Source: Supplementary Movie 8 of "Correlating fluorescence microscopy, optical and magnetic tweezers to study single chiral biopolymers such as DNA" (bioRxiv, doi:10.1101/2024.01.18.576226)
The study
The authors built an instrument that combines optical tweezers, magnetic tweezers and fluorescence microscopy, so that single DNA molecules can be stretched and twisted in the focal plane while they are imaged. There are no cells; everything is purified components in a flow cell.

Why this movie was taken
It is part of the tests of interactions between more than one DNA molecule. Two DNA molecules braided together link a surface-fixed anchor bead (nominally 5 µm, labelled at the top) to an optically trapped magnetic bead (nominally 3 µm, circled at the bottom). The DNA is probably the paper's standard construct of about 15 kbp made from lambda phage DNA. The single greyscale channel is fluorescence of SYBR Gold, a dye that intercalates into DNA; DNA also coats the anchor bead. The imaging buffer contains oxygen scavengers. Whether the trapped bead is rotated here is not stated. The printed clock runs from 0.00 to 13.64 s. Scale bar 1 µm.

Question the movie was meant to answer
How do two braided DNA molecules held between the beads look and behave over time during fluorescence imaging?

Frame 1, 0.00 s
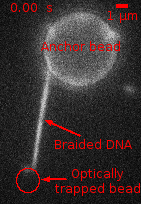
Two double-stranded DNA molecules, wound around each other, bridge the fixed anchor bead and the magnetic bead in the optical trap. Each is a semiflexible polymer: thermal motion tends to coil it, and the trap's pull straightens it. If the ends cannot swivel freely, the crossings stay locked in, and tension presses the helices together against their electrostatic repulsion. In cells, similar intertwinings link newly replicated DNA until topoisomerases remove them; no enzyme is reported here, so the movie probes how the bare, dye-loaded braid holds up under tension and illumination.

At present the braid is intact and taut. SYBR Gold marks one straight line with no slack, bright plectoneme-like spot or visible fork. The two helices lie closer together than light can resolve, so their number and crossings rest on the authors' label rather than on this image. By the scale bar the tether spans roughly 8 µm, whereas 15 kbp of relaxed B-form DNA is about 5 µm long. If that construct was used, intercalation has probably lengthened and partly unwound the helices, with tension adding to the extension. DNA coating the anchor bead gives its bright rim, while the trapped bead carries little visible DNA beyond a faint signal near the attachment.

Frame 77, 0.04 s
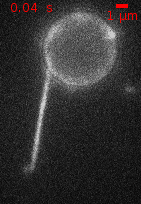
The braid is still intact and taut, with no visible change after 40 ms. At the scale of this image, its path stays straight and its attachments stay put. A slack DNA of this size would probably shift its contour visibly in this time, so the steady line fits tension suppressing sideways thermal motion. It does not tell us whether crossings are being added or removed, because the individual helices remain unresolved.

With the annotation gone, the faint SYBR Gold signal at the trapped bead shows as a short hook, turning sideways from the end of the braid along the near side of the bead. This is probably DNA held on the bead's surface. It could also be one helix leaving the braid for a separate attachment point, but no clear fork is resolved. The brighter patch on the anchor bead's rim is probably locally denser DNA coating, and its sharper look here is within frame-to-frame variation.

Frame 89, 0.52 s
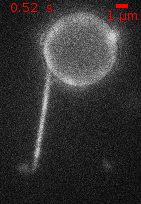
The braid stays taut and intact for this half second, with no lasting change in its length or line and no clear loss of SYBR Gold signal. DNA that is not pulled from both ends behaves differently. The hook at the trapped bead changes shape from frame to frame and now reaches out as a fuzzier tuft, a little over 1 µm long. This makes a helix stretched to a second attachment point less likely. It is more probably DNA held loosely, perhaps at one end, although small rotations of the bead could also move it.

The anchor bead's bright patch likewise alternates between compact and diffuse, as expected if its DNA coat includes flexible chains recoiling thermally. Beyond the bead, faint compact spots come and go, and a spot near the trapped bead's level wanders by only a fraction of a micrometre. These are probably free DNA coils diffusing through focus. No spot is seen leaving or joining the braid.

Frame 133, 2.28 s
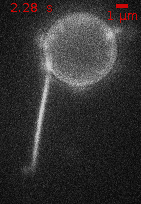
The braid keeps its length and line through 2.28 s, with no break, fork or fading beyond frame-to-frame flicker, so about 1.8 s of further illumination has not visibly damaged it. DNA without tension at both ends keeps reshaping. The hook at the trapped bead shortens and spreads repeatedly. On the anchor bead, the dense patch contracts and spreads, and by 2.28 s a faint wisp reaches out from it by roughly a micrometre. This strengthens the view that the coat includes long chains with free ends, alternately coiling and extending. Brighter DNA also appears beside the braid's attachment from about 1.4 s, but it changes place along the rim and never moves down the braid. It is probably coat DNA, not crossings or slack entering the braid.

The isolated spot moves about 1 µm in a few tenths of a second, then is lost by 1.64 s. That is about the speed expected of a free coil of tens of kilobase pairs, supporting diffusion over surface tethering.

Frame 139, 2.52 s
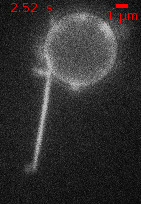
The braid stays taut and unbroken while the slack DNA around its upper attachment recoils and extends again. Bright coat DNA first lies along the rim there, gathers by 2.44 s into a compact knob beside the braid, then reaches sideways as a wisp a little over 1 µm long by 2.52 s. This is probably a chain held at one end, or a loose loop, stretching out thermally. It could also be a strand peeling from the braid, but the line below shows neither a fork nor the lasting loss of SYBR Gold signal expected if one of two helices had left.

The wisp on the opposite side of the anchor bead extends further by 2.36 s, to nearly 2 µm, then largely gives way to a dense patch on the rim with faint haze outside it. The chains point away from the bead in opposite directions and reshape out of step, which fits thermal motion better than flow. The braid itself only shifts back and forth by about 0.2 µm or less.

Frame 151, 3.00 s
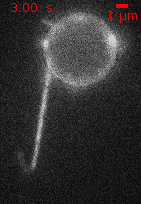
The braid keeps its length and line, while the loose DNA at the trapped bead unfurls. The hook stays short until 2.92 s, then within 80 ms opens into a faint J about 2 µm long, its tip turned back beside the braid toward the anchor bead. A chain stretched between two attachments could not double back like this, so it is probably held at one end, or is a narrow loop. This corrects the early reading of DNA lying on the bead's surface: at least its outer part is free in solution.

The wisp beside the upper attachment shrinks back by 2.68 s with no lasting loss of SYBR Gold signal from the braid, weakening the peeling-strand alternative. Coat DNA condenses into a knob farther up that side, and the opposite patch tightens about 1 µm along the rim. The braid's attachment stays put, so separate chains recoiling explains this better than the bead turning.

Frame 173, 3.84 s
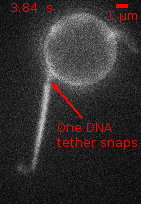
One helix of the braid has now failed near the anchor bead, according to the authors' label, while its partner keeps carrying the load. The tether keeps its length and line, but SYBR Gold signal dims over roughly the first half to 1 µm below the bead. A similar dimming at 3.32–3.40 s had recovered by 3.48 s, so it was probably flicker. From 3.64 s the upper 2–3 µm of line below that point brightens by roughly a tenth to a fifth and stays bright, and by 3.84 s the top has dimmed. The helix therefore probably let go between 3.56 and 3.84 s. This is what a freed end would do as it slackens and retracts along the survivor. A free end under tension would normally recoil within about a tenth of a second, so this short retreat suggests that wrapping around its partner holds it back. This is the first image evidence for two helices.

The authors attribute this break to reactive oxygen species, which oxygen scavengers reduce but do not abolish. Nothing here reports them, and a lost bead attachment would look the same. The J at the trapped bead has recoiled to a tuft, while an anchor-coat chain extends about 2 µm, continuing their thermal motion.

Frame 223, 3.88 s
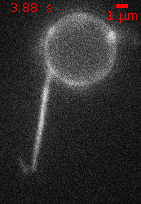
The surviving helix still holds the beads at the same separation, and the broken one stays gathered along it. The dim stretch below the anchor bead persists and now spans nearly 1 µm, with the brighter line starting perhaps 0.3 µm farther down. That fits a freed end creeping toward the trapped bead as its turns loosen around its partner, but one 40 ms step is close to frame-to-frame flicker. No loose strand appears beside the line, so any slack must lie within its unresolved width.

The untensioned chains move much faster. The anchor-coat chain that reached out about 2 µm has mostly collapsed into a bright compact patch at its base, leaving faint haze. Because the patch brightens as the chain disappears, recoil explains this better than drift out of focus alone. Meanwhile the tuft at the trapped bead reopens into a J. Without such wrapping or other friction, the broken helix should probably have retracted about as quickly.

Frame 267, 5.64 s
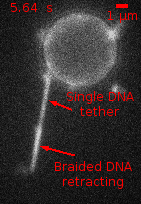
The broken helix is now clearly retracting along its partner, away from the anchor bead and toward the trapped bead. The boundary between the dim single-helix stretch and the brighter two-helix stretch lies about 1 µm from the anchor bead at first and about 4.5 µm by 5.64 s, confirming the creep suspected earlier. Retraction is uneven: it is fastest between 4.12 and 4.76 s, at roughly 3 µm/s, nearly pauses until 5.08 s, then advances again and slows.

Entropic recoil probably drives it, while the free end must swivel around the survivor to undo each turn, so drag or occasional tight crossings could cause the pauses. SYBR Gold signal is strongest just behind the retreating end, as expected if slack accumulates there. The single-helix stretch keeps about 70% of the braid's signal rather than half. The survivor, now carrying both helices' load, may have taken up some extra dye, since tension favours intercalation (PMC4557362), although the display may also compress bright signal. The survivor stays straight at unchanged length, so one helix suffices to hold the load.

A compact DNA coil drifts in from the edge of the field by 5.00 s, moves nearly 3 µm along the anchor bead and then more than 1 µm back, fitting diffusion; it does not come from the tether.

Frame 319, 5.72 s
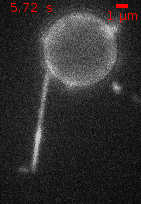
The retracting helix barely advances in these 80 ms. The boundary between the single-helix and two-helix stretches stays about 4.5 µm from the anchor bead, within flicker, which continues the slowing seen just before. The SYBR Gold signal looks more concentrated in a slightly broadened segment, about 1 µm long, right behind the retreating end. Slack DNA has probably bunched up there because the remaining turns around the survivor hold it back, although a single frame could exaggerate the contrast. The survivor still spans the beads, straight and at unchanged length, so the pause does not reflect a change in bead separation.

The unbraided chains keep fluctuating independently. The dense patch on the anchor coat spreads along the rim as its outward wisp shortens, and the loose DNA at the trapped bead sharpens into a sideways strand about 1 µm long. The free coil beside the anchor bead hardly moves.

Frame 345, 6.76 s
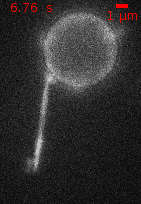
The broken helix is still retracting toward the trapped bead, but at less than a third of its earlier peak speed. The boundary between the one-helix and two-helix stretches moves from about 4.5 to just over 5 µm below the anchor bead, averaging roughly 0.8 µm/s, so the hesitation at 5.72 s was not a permanent jam. Slack has probably relaxed much of the broken strand's tension, weakening the recoil while the remaining turns still cause friction.

The SYBR Gold-rich segment travels with the retreating end. It bulges slightly sideways at 6.28–6.44 s, consistent with loose coils around the survivor, then looks narrower and more drawn out by 6.76 s. Its shape therefore fluctuates as slack redistributes. The survivor keeps the beads at the same separation.

A bright knob near the upper attachment shifts along the anchor rim and is more likely mobile coat DNA than returning tether. The free coil leaves view, as diffusion predicts.

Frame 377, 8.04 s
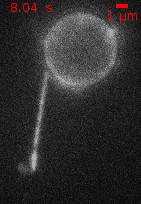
The broken helix has nearly finished its retreat and is now gathered beside the trapped bead, its probable remaining attachment. The boundary between the one-helix and two-helix stretches moves from just over 5 to about 6.5 µm below the anchor bead, at roughly 1 µm/s. Small halts and backward steps are no larger than frame-to-frame flicker. The SYBR Gold-rich part is shorter and broader, about 1.5 µm long. A relaxed 15 kbp coil is typically about 1 µm across, so the strand is probably approaching that size, with little elastic recoil left. Any remaining turns around the survivor are unresolved.

The survivor stays straight at unchanged length, still carrying the load after more than 4 s alone.

At the upper attachment, the bright knob seen earlier lasts until 7.40 s and brightens about the first 1 µm of the survivor. By 7.48 s it has swung off the tether to lie beside it, and by 7.56 s it has spread along the anchor rim. It does not travel farther down the tether, so it is probably a mobile coat chain that lay against the survivor for a while. The loose DNA at the trapped bead extends sideways, then contracts into a tuft, still distinct from the retracted helix.

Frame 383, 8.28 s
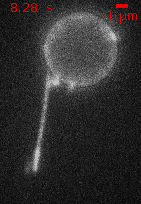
The surviving helix still carries the load and swings sideways toward the underside of the anchor bead. Between 8.04 and 8.28 s almost its whole length moves about 0.3 µm, and only the stretch next to the trapped bead moves less, about 0.15 µm. The swing brings the helix back from one side of its mean line to the other, and later sways are about as wide, so it fits thermal motion of a taut chain and bead. The helix looks broad and gently bowed at 8.20 s, then sharp and nearly straight by 8.28 s, with a slight bend close to the anchor bead. There a change in contact with the anchor coat may add to the shift; a lasting loss of tension is not needed.

A compact SYBR Gold-rich knob appears beside that bend at 8.20 s and remains joined to the line at 8.28 s. It is probably coat DNA coiling there, perhaps snagging the survivor, although slack from the survivor's own attachment cannot be excluded. A second coat chain extends nearby.

The broken helix stays near 1.4 µm long until 8.20 s, then lengthens to about 2 µm. Its free end has therefore stopped retreating for now, and this single-frame stretch probably reflects thermal reshaping.

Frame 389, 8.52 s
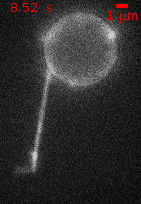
The surviving helix has returned to a straight line into the anchor rim, so the disturbance at 8.20–8.28 s was brief and the survivor still carries the load. The SYBR Gold-rich knob moves back about 0.5 µm toward the tether–rim junction by 8.44 s, then fades to diffuse signal by 8.52 s. No brightening passes down the survivor, and the trapped end hardly moves. This favours a coat chain that coiled against the tether and then relaxed over the rim, although brief slack at the survivor's own attachment remains possible. The neighbouring coat chain has also recoiled.

The broken helix shortens to about 1.4 µm by 8.36 s, confirming that its 2 µm extension was thermal. By 8.52 s most of its signal lies in a knot under 1 µm long, roughly 1 µm from the trapped bead attachment, with a dimmer strand below. Slack has probably gathered toward the free end, perhaps held by remaining turns. Meanwhile the separate loose DNA at the bead opens from a tuft into a sideways strand about 1.5 µm long.

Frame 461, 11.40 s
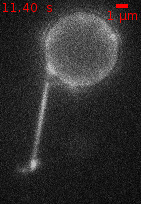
The broken helix finishes most of its retreat, settling into a compact coil at the trapped bead. Its SYBR Gold-rich segment shortens from about 1.5 µm at 9.00 s to about 1.2 µm by 9.96 s, lengthens slightly again around 10.4–10.9 s, then measures just under 1 µm at 11.40 s. This is close to the size expected of a relaxed 15 kbp coil, so little elastic recoil remains. The knot seen at 8.52 s above a dimmer strand did not persist, so any turns holding it there have probably loosened.

The survivor stays straight, holds the same bead separation and keeps its SYBR Gold signal, so about 7.5 s alone under illumination has not visibly dimmed it. The bright coat DNA that often lay over its upper attachment has largely left by 11.40 s, so the line now meets the rim through a darker gap. The survivor's own signal just below the rim is within its usual range, so this is no sign of a second break.

Coat chains condense and relax at changing sites on the anchor bead, while the loose DNA at the trapped bead shrinks and re-extends. A free coil moves about 2 µm in 0.48 s, then blurs, fitting diffusion through focus.

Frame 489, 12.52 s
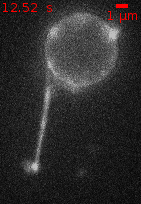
The surviving helix still holds the beads alone. SYBR Gold signal keeps flickering just below the anchor rim: it reaches close to the rim at 11.96 and 12.20 s, and at 12.52 s it dims there for under 1 µm, but nothing has recoiled. With no partner left to carry load along that stretch, a severed survivor would have lost its straight line within about a tenth of a second. Variable focus, dye signal or coat DNA near the bead is more likely. At 12.52 s the line as a whole also lies about 0.2 µm to one side of its position a frame earlier, still within its usual sway.

The broken helix is now a relaxed coil, still at the trapped bead. It stretches briefly at 11.96 s, then becomes a round spot about 0.8 µm across, roughly 0.2 µm farther from the anchor. This small shift could be the last of its retreat or slight bead movement.

The adjacent loose DNA alternates between tuft and sideways strand. On the anchor bead's far side, coat DNA spreads along the rim at 12.20 s, then gathers into a bright knob. A free coil, if the same one, moves about 1.4 µm from 12.36 to 12.52 s, consistent with diffusion.

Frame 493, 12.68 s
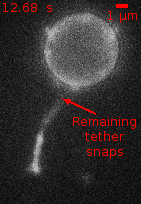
The surviving helix has now failed near the anchor bead, as the authors label it, so no DNA visibly links the beads. At 12.60 s it still bridged them, but its upper 1–1.5 µm was already fainter, fuzzier and displaced about 0.3 µm to the side, more than the lower part. By 12.68 s it has left the anchor rim, curves freely, and spans about 6 µm instead of roughly 8 µm.

This apparent retreat of about 2 µm within 80 ms is at least 25 µm/s, several times the first helix's peak of about 3 µm/s. That supports wrapping around a partner as the brake on the first retreat. The faint, broad outer half is probably chain moving during the exposure or out of focus. The brighter 3 µm next to the trapped bead probably combines relaxing survivor with the first helix, whose round coil is no longer distinct.

The survivor had carried the load alone for almost 9 s. Dye-sensitised strand breaks remain a plausible cause, but loss of its anchor attachment would look the same. The base of the DNA at the trapped bead has shifted only about 0.15–0.2 µm, away from the anchor, as a bead freed from the tether's pull should begin to do.

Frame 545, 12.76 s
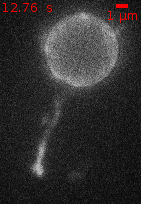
The survivor's recoil has almost stalled: the chain bends slackly but still spans 6-7 µm, with its visible end little more than 1 µm from the anchor rim. It has therefore made no clear net retreat in 80 ms. A freely recoiling 15 kbp helix should probably have collapsed much further by now, so the rate of at least 25 µm/s in my last note, and the argument about braking built on it, are uncertain because some of that apparent retreat may have been a dim end going undetected. The helix could be longer than assumed, drawn out by weak flow, or briefly snagged by coat DNA; no link to the rim is resolved.

The trapped bead is also responding to the lost load. The base of the DNA has moved about 0.4 µm from its place before the break, away from the anchor and sideways, farther than its earlier wander. The tether probably held the bead off the trap centre, and the trap has now drawn it back, perhaps turning it as well.

The curve has reshaped, as expected without tension. A faint SYBR Gold patch lies beside mid-chain, perhaps a loop or part of the first helix, or a passing coil. Signal gathers into a brighter knot at the trapped bead, probably pooling relaxed DNA from both helices with the bead's loose DNA. A free coil nearby moves almost 1 µm, fitting diffusion.

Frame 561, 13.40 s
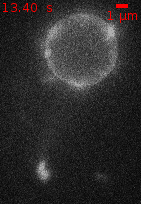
The survivor now finishes most of its retraction to the trapped bead, so the apparent stall at 12.76 s was only temporary. Its visible span falls from 6–7 µm to a hooked chain of about 4 µm at 12.92 s, and by 13.08 s only faint haze extends beyond a compact mass, which is about 1.7 µm long at 13.40 s. That is roughly 15 µm/s, still well above the first helix's peak, so the idea that wrapping braked the first retreat regains support. Entropic recoil is the likely drive. The mass probably pools both helices with the bead's loose DNA, and it covers about half as much area again as the first helix's coil did. Its total signal rises much less than a whole added helix should give, so part of the survivor is probably in the out-of-focus haze, or lost.

The mass keeps shifting away from the anchor and sideways, to about 0.7 µm from where the DNA met the bead under load. The trap would return the bead within milliseconds, so this slower drift fits the untethered bead turning, or the coil reshaping on it.

A coat-DNA wisp points toward the chain at 12.92 s and is gone by 13.08 s, which fits a brief snag without proving one. The patch beside mid-chain moves steadily away by about 1 µm per 0.16 s until 13.24 s, so it was probably a free coil or detached fragment, not an attached loop.

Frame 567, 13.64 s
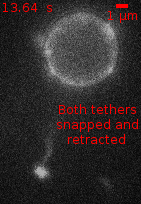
Both helices have now let go of the anchor bead and recoiled, as the authors' label states, and only thermal reshaping remains. The DNA at the trapped bead rounds up from about 1.7 to roughly 1.2 µm, but a faint, curved strand extends from it toward the anchor bead. It is hazy at 13.48 s, then sharper and about 2–3 µm long at 13.56 and 13.64 s. I was therefore too quick to call the survivor's retreat finished at 13.40 s: part of the chain was probably out of focus in the haze and has drifted back, although a loose end of either helix could have re-extended. Such a long tail is unusual for a relaxed 15 kbp coil, so longer DNA or weak flow remains possible.

No link re-forms to the anchor bead. Near the old attachment, a knob projects at 13.56 s and is gone by 13.64 s, more like mobile coat DNA than a lasting tether stub. Whether strand breakage or lost attachment released either helix remains unresolved.

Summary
Two DNA helices wound around each other link the anchor bead to the trapped magnetic bead. Trap tension opposes their tendency to coil, and a helix freed at one end must swivel around its partner to retract. SYBR Gold marks the braid as one taut line through about 3 s, with no fading, while loose DNA on both beads keeps coiling and extending. One helix fails near the anchor bead, probably between 3.56 and 3.84 s. Its free end retreats along the survivor, reaching about 3 µm/s between 4.12 and 4.76 s, with pauses. It passes 6.5 µm from the anchor by 8.04 s and is a coil just under 1 µm long by 11.40 s. The survivor holds the bead separation alone for almost 9 s without dimming, then fails near the anchor between 12.60 and 12.68 s. It recoils mostly by 13.08 s, at roughly 15 µm/s, while the DNA's base at the trapped bead shifts about 0.4 µm by 12.76 s, mostly sideways and partly away from the anchor, probably because the bead is released from the tether's pull. At 13.64 s nothing links the beads; a compact mass with a faint tail remains at the trapped bead.

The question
The movie answers this partly. It clearly shows that a taut braid looks like a single straight line (0.00–3.00 s), and that the helices fail one after the other (3.84 and 12.68 s). The moving step in SYBR Gold signal, seen at 5.64 and 6.76 s, is the best image evidence for two helices: one retracts while the other still spans the beads. The single-helix stretch keeps about 70% of the braid's signal rather than half, so signal does not simply count helices. By 11.40 s the first is a coil, and by 13.64 s both have mostly retracted. The crossings are never resolved, so the number of turns and the braid geometry rest on the authors' description. The authors attribute the first break to reactive oxygen species, but the movie does not show its cause, nor force or torque, and this is one pair of molecules.

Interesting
First, the broken helix took about 8 s to coil up and paused, whereas the survivor mostly recoiled in about 0.4 s. In another movie from this paper, an unbraided tether of about 5 µm collapses to a spot within about 0.16 s of last being seen intact. Winding around a partner probably acts as a brake; I am fairly sure, although tension and loose DNA also differed. In an enzyme study, braided DNAs were taken to slide freely past each other (PMC3322154), so swivelling drag may matter more than tight crossings. Repeat with known turn numbers, tensions and salt, and with unbraided pairs.

Second, both helices released near the anchor bead, at different times. This could reflect light-induced strand breaks, weak attachments or contact damage at the rim; I am unsure which. Vary light dose, scavenger and attachment chemistry, and look for a labelled stub left on the anchor.

Third, the tether spans roughly 8 µm, whereas relaxed 15 kbp DNA is about 5 µm. SYBR Gold can lengthen DNA up to 1.7-fold (PMC8136779), which would suffice, but the authors report just over 30% in their own measurements, giving nearer 6.7 µm. The DNA may be longer than assumed, which the 2–3 µm tail at 13.64 s would fit, or the scale may run high, since the nominal 5 µm anchor bead measures about 5.6 µm by the same bar. My confidence is low, since the construct here is only presumed. Measure force–extension curves across dye concentrations on DNA of verified length.

